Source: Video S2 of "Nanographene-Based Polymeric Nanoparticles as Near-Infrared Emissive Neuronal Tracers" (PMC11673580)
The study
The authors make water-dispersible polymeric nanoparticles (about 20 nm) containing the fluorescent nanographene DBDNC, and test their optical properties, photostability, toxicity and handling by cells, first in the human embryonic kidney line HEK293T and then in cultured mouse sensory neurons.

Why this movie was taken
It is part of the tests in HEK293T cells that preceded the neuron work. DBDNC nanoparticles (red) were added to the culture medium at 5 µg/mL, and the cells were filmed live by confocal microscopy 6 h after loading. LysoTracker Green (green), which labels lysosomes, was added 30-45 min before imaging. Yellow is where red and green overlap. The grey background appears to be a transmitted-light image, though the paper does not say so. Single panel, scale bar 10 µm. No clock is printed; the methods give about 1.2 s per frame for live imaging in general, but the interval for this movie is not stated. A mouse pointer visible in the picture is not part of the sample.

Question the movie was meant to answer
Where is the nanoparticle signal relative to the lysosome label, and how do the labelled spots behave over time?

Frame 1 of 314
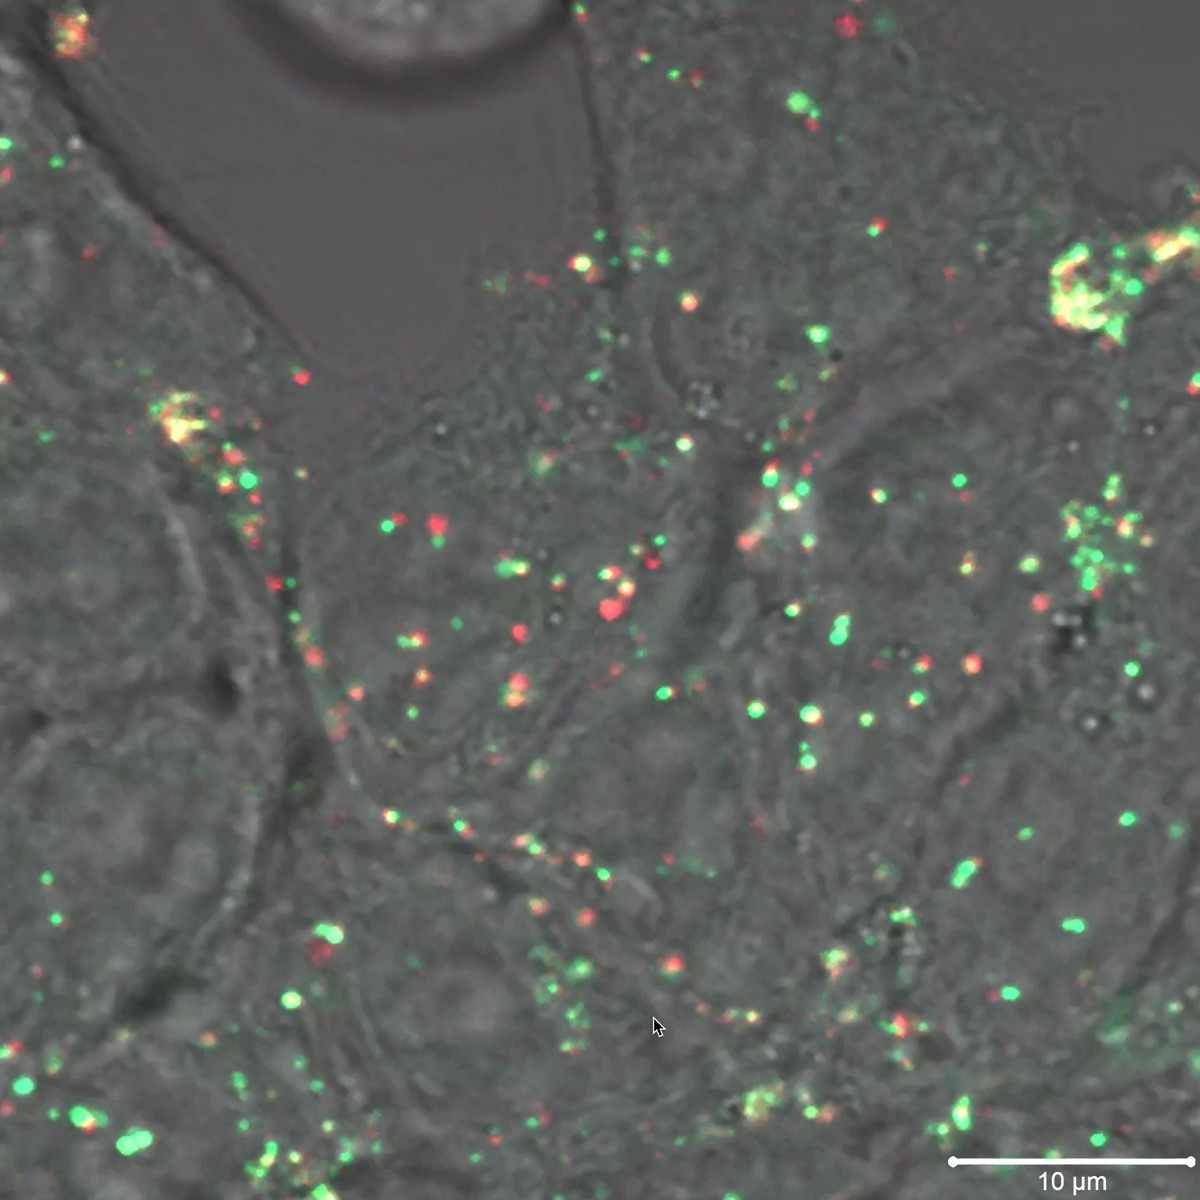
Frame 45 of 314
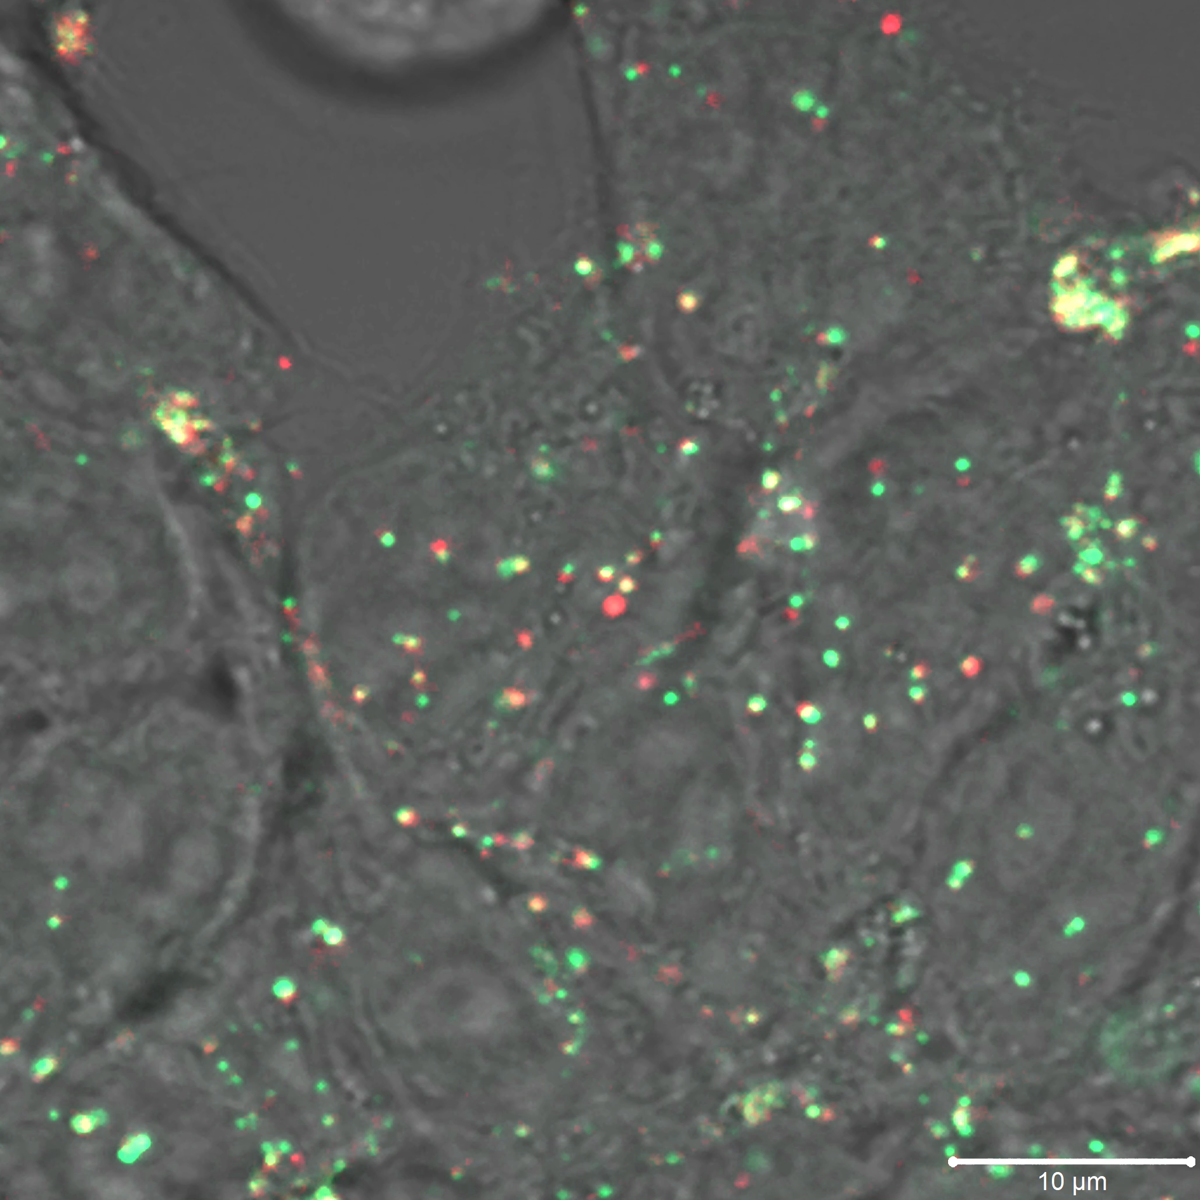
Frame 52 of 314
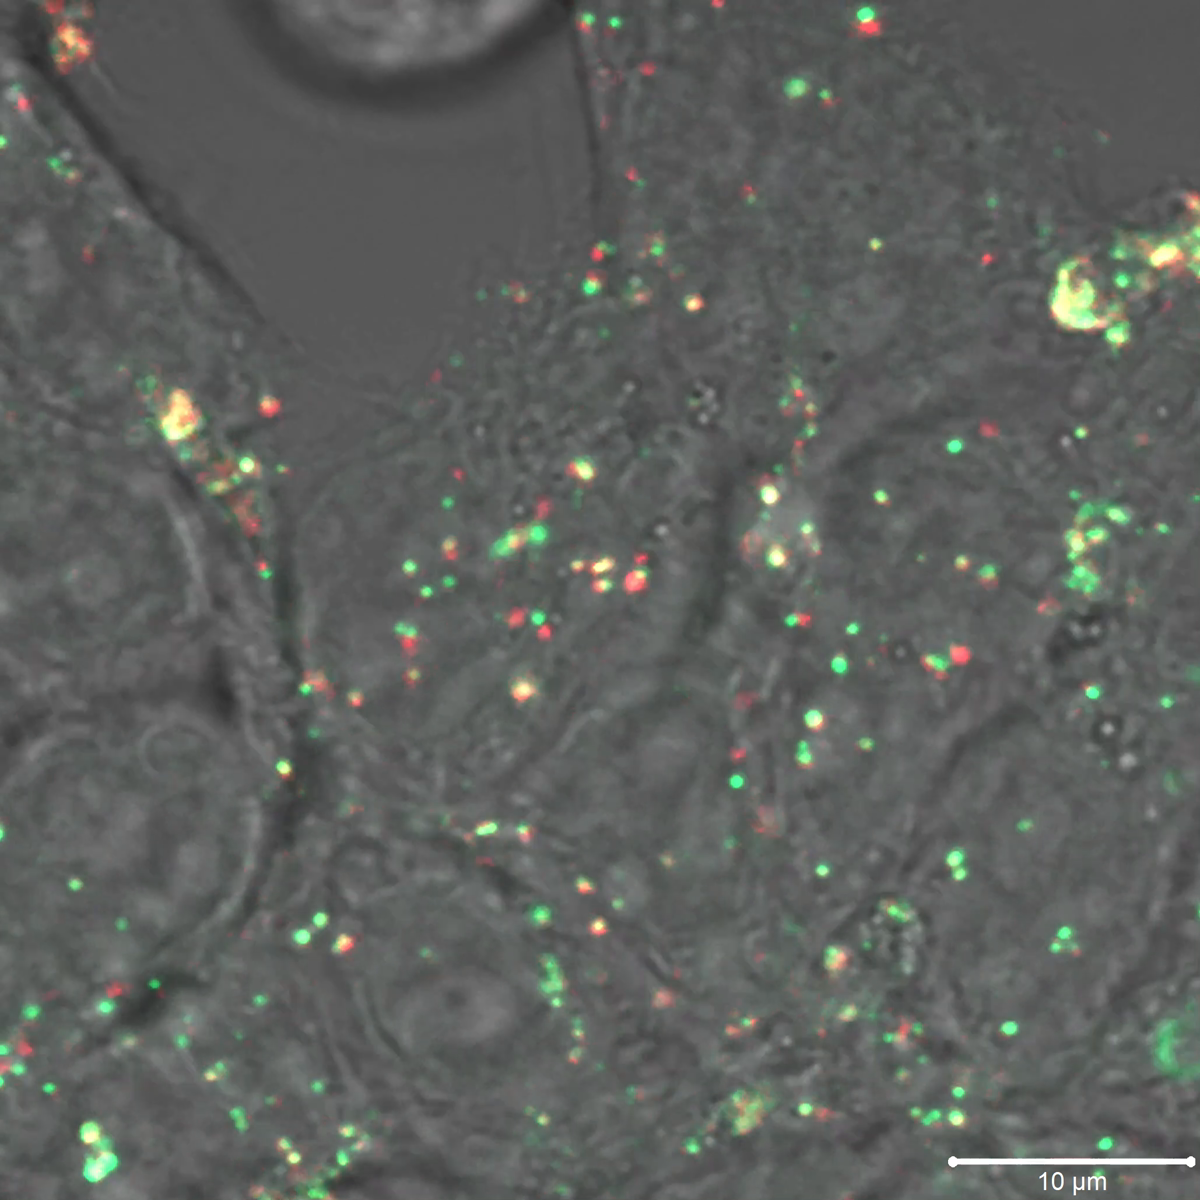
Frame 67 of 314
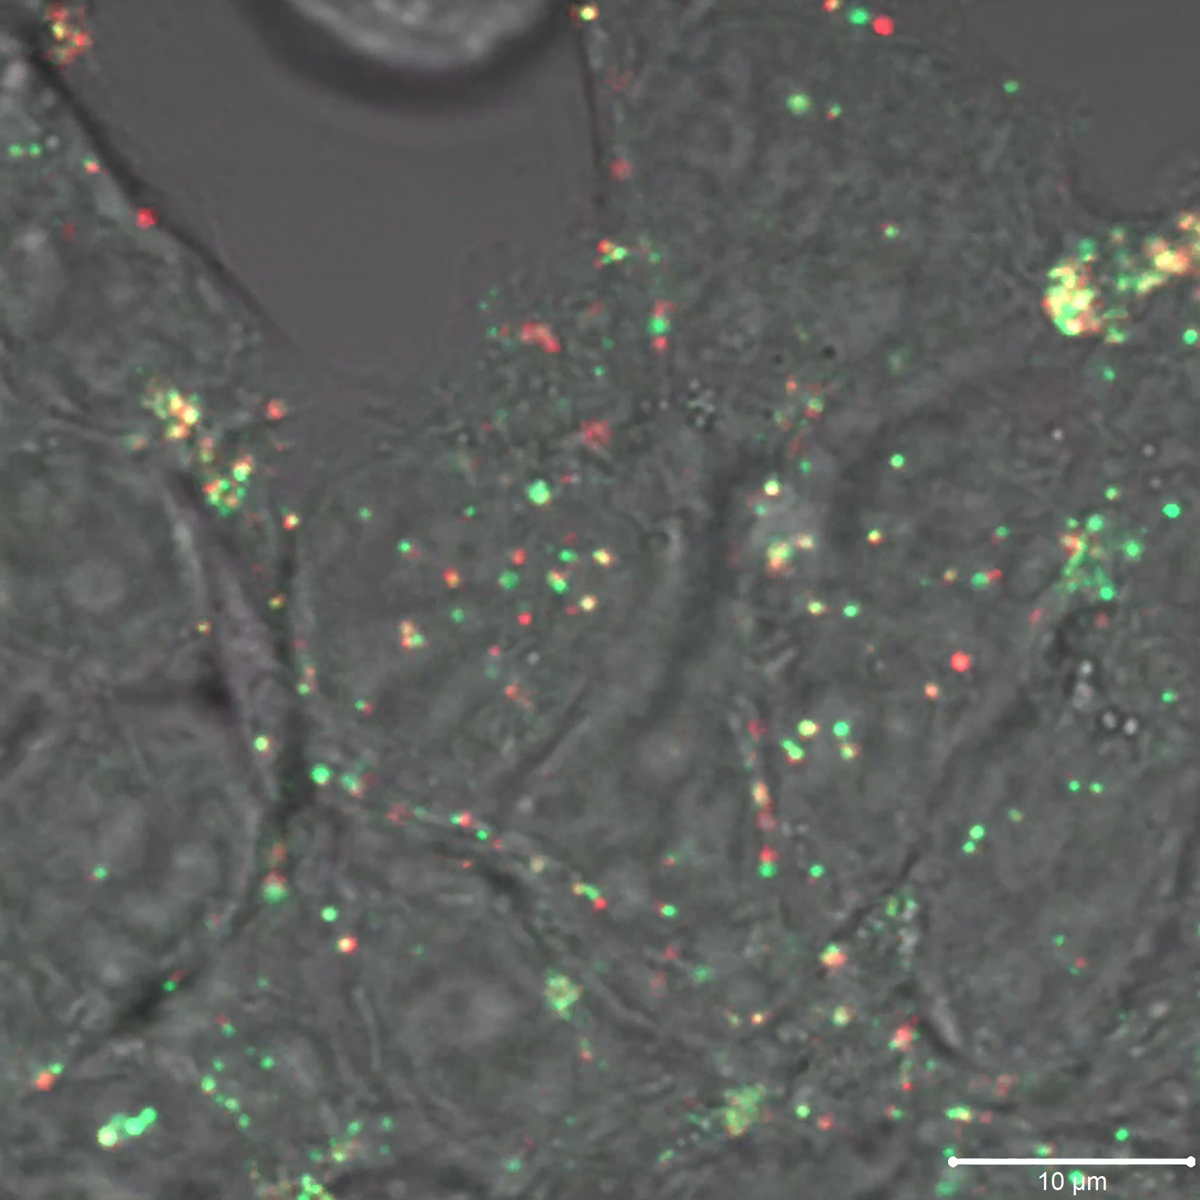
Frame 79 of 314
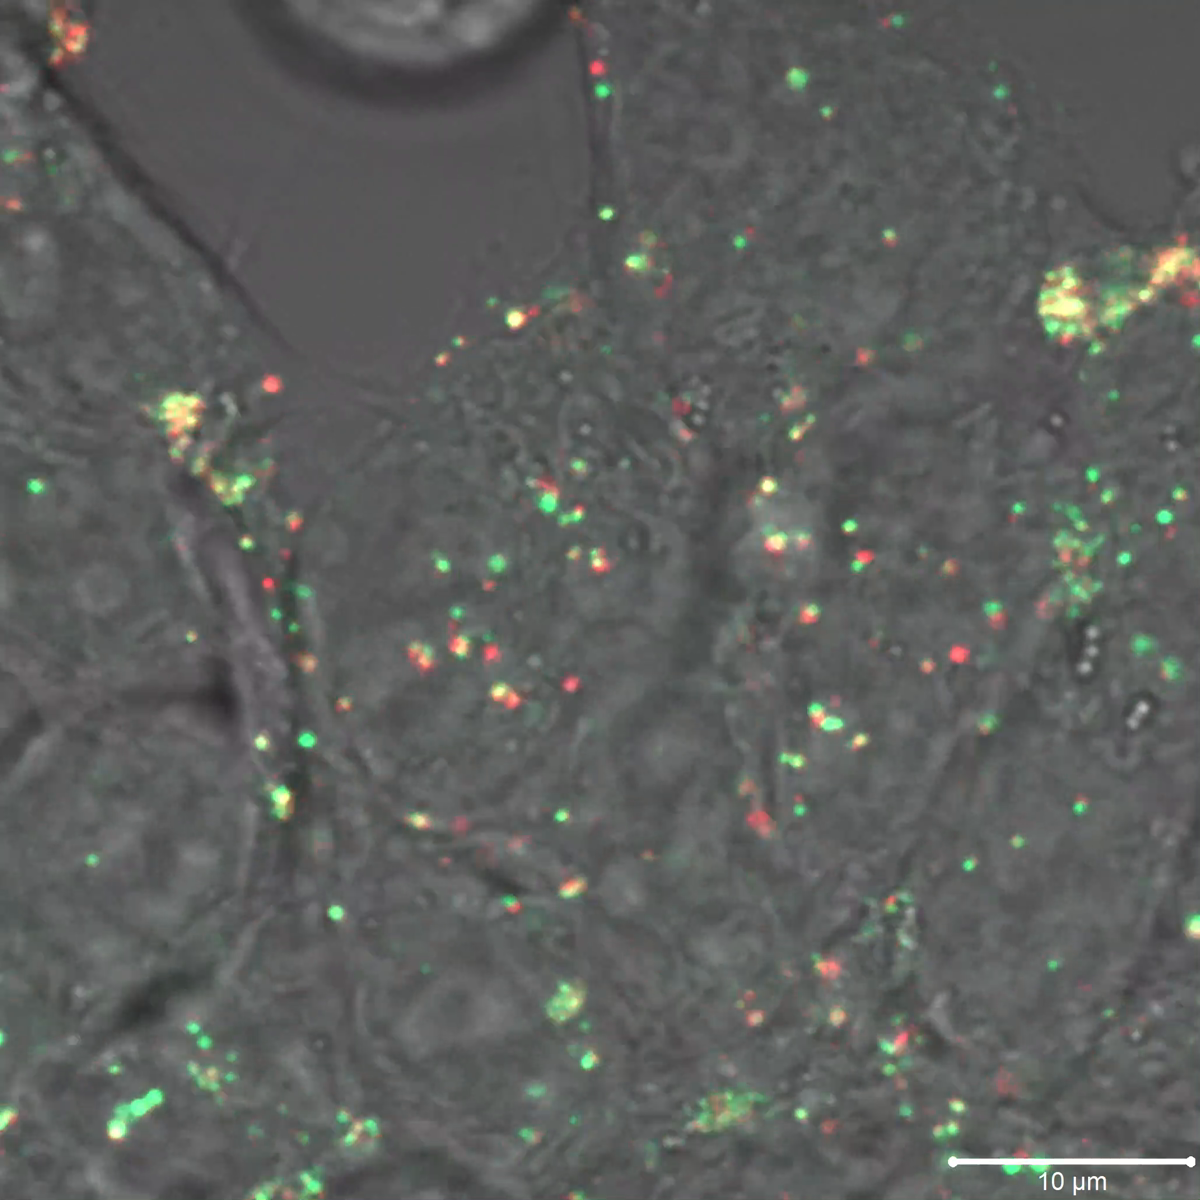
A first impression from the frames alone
The most heavily loaded DBDNC bodies tend to be LysoTracker-poor, and the brightest acidic bodies show little DBDNC. Seen: the large lobed DBDNC body in the central cell (frames 1-54), the bright body to its right, large bodies near the central cell at frame 71, and the travelling body at frame 89 all show little or no LysoTracker in their interior. The two brightest acidic bodies in the central cell (frames 89-107) show no clear DBDNC. Many small puncta carry both labels. An inverse relation between load and acidic signal is not what simple progressive delivery to lysosomes predicts. Inference: large bodies could be non-acidic endosomes, surface aggregates, lysosomes whose acidification is disturbed by load, or acidic vesicles in which dense DBDNC quenches or absorbs LysoTracker emission. The last would make overlap underestimate delivery. Display saturation could exaggerate the pattern.

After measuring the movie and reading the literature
No general trade-off between particle load and acidity
Several of the biggest particle-filled spots in these cells do lack the acid-compartment dye, but across about 97 particle spots per image in this one movie, heavily loaded spots lack it about as often as the others, so the few striking examples do not show a general rule.

What could not be tested comes first. There are no raw intensities, no acidity-independent marker, no DBDNC bleaching test and no second LysoTracker movie, so the cause of any LysoTracker-poor body is open. Everything here comes from one clipped screen recording of one field, whose 44 distinct pictures are repeat views of the same vesicles.

The first reader's examples are mostly there. In 6 of 7 checked views, the named large DBDNC bodies have LysoTracker below 15 units, most near what a shifted image gives; several rank first or second in their frame by total DBDNC. The seventh, at frame 71, is clearly labelled. For the bright acidic bodies, one of each pair holds little DBDNC; the other appears to hold some once clipping is allowed for.

The general rule does not follow. Across 4,257 object views, about 97 per picture, LysoTracker is unrelated to DBDNC area or total beyond the shifted-image null. Among the top tenth by total DBDNC, 117 of 446 views are LysoTracker-poor, against 1303 of 3811 of the rest. Among the ten largest central bodies per picture, 271 of 440 views have clear LysoTracker. Artificially dimming LysoTracker in the top tenth turned all three correlations negative, so a strong trade-off would have been seen.

Some measurements lean the other way. Ranked by peak brightness, 176 of 446 top-tenth views are LysoTracker-poor, against 1244 of 3811, and the five brightest bodies per picture are poor in about 47%. Unsaturated and central bodies have area correlations slightly below null. Peaks are clipped, and few bodies are involved, but a weak effect or a small special class remains possible. I also withdraw my earlier whole-field ranks: cluster margins had supplied the 'largest' body in 43 of 44 pictures.

Why might the pattern stand out? A body bright in both colours looks yellow, so a search for large red or bright green bodies could favour single-label ones. That is inference. Clipping with simple unmixing can also create a false inverse in a simulation with none.

The remaining picture is ordinary: at 6 h, DBDNC bodies with and without LysoTracker coexist at all loads. The paper reports about 35% overlap at 6 h and about 67% at 24 h, with separate red, green and yellow spots in what appears to be this field (Fig 3c,d). Fig S12 adds depth but no LysoTracker. The paper does not plot LysoTracker against load. Weak DBDNC absorption where LysoTracker emits, and possible transfer seen with other particles (PMC12898725), leave partial dimming untested.

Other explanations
These are causes for the LT-poor bodies or for a weak real trend; none was directly tested.

1) A small class of very bright non-acidic bodies, about 10%. For: peak ranks 1-5 are LT-poor in 0.47-0.48 of views against 0.24-0.37 lower. Against: peak is clipped, few bodies, no such excess by total DBDNC.

2) Load disturbing acidification, about 5%. For: large LT-empty bodies. Against: no general fall with load.

3) DBDNC absorbing or taking energy from LT emission, about 5%. For: DBDNC absorbs at 500-600 nm (Fig 2a); shortened LysoTracker Green lifetime with other particles (PMC12898725). Against: absorption near 500 nm is only about 0.2 of the 638 nm peak as read from the figure, and many heavily loaded bodies keep clear LT. Partial dimming is not excluded.

4) Channel lag, motion or focus making the named bodies look empty, about 5%. Against: large LT-poor bodies are seen near the same place at frames 44 and 54; identity was not tracked, and focus was not measured.

5) Bleaching alone, small. LT falls (5.88 to 3.67), but the lobed body is LT-poor in the first picture, and the share of DBDNC objects with LT >20 stays 0.63-0.65 (old mask).

Early endosomes or surface clumps are compatible with the main reading, but not shown.

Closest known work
Nearest: PMC11673580 (source; opened in passages, figures viewed). Same: these cells and dyes, partial overlap at 6 h. Differs: no LT against load per vesicle. What is left as new is only a mostly null load-LT comparison in one clipped movie.

PMC12898725 (opened, passages): LysoTracker Green with other far-red particles, lifetime shortening possibly from FRET. Same: proposed dye-to-particle transfer. Differs: particles, cells, and method.

PMC3200357 (opened, passages): dextran lies in Rab7, LAMP1 and double-positive vesicles early and in LAMP1-containing ones later. Same: cargo in mixed compartments in transit. Differs: dextran, protein markers.

PMC10910517 (opened, passages): nanographene DBOV-OTEG colocalised with LysoTracker Green. Differs: molecular dye, no load analysis seen.

PMC4709927, PMC6861930 (not opened, search openings only): nanoparticle-related lysosomal dysfunction in A549; leads only.

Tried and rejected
A check used the wrong sign for the channel offset; superseded. Checks leaked cluster margins into the 'largest' objects (43 of 44 states), so the statements that the largest object is always LT-positive and that whole-field correlations are weakly positive are withdrawn; a check replaces them. With linear unmixing the brightest central acidic bodies looked DBDNC-poor (20 against 43 in ranks 16-40); after clip-aware unmixing rank 1 carries 78, a reconstruction that depends on the estimated grey level and blue channel. A check shows false rings in clipped LT bodies. Restricting to unsaturated objects selects on intensity and excludes most of the brightest bodies. Shifted-image null is not cell-matched; vesicles were not tracked; p values in a check treat objects as independent.

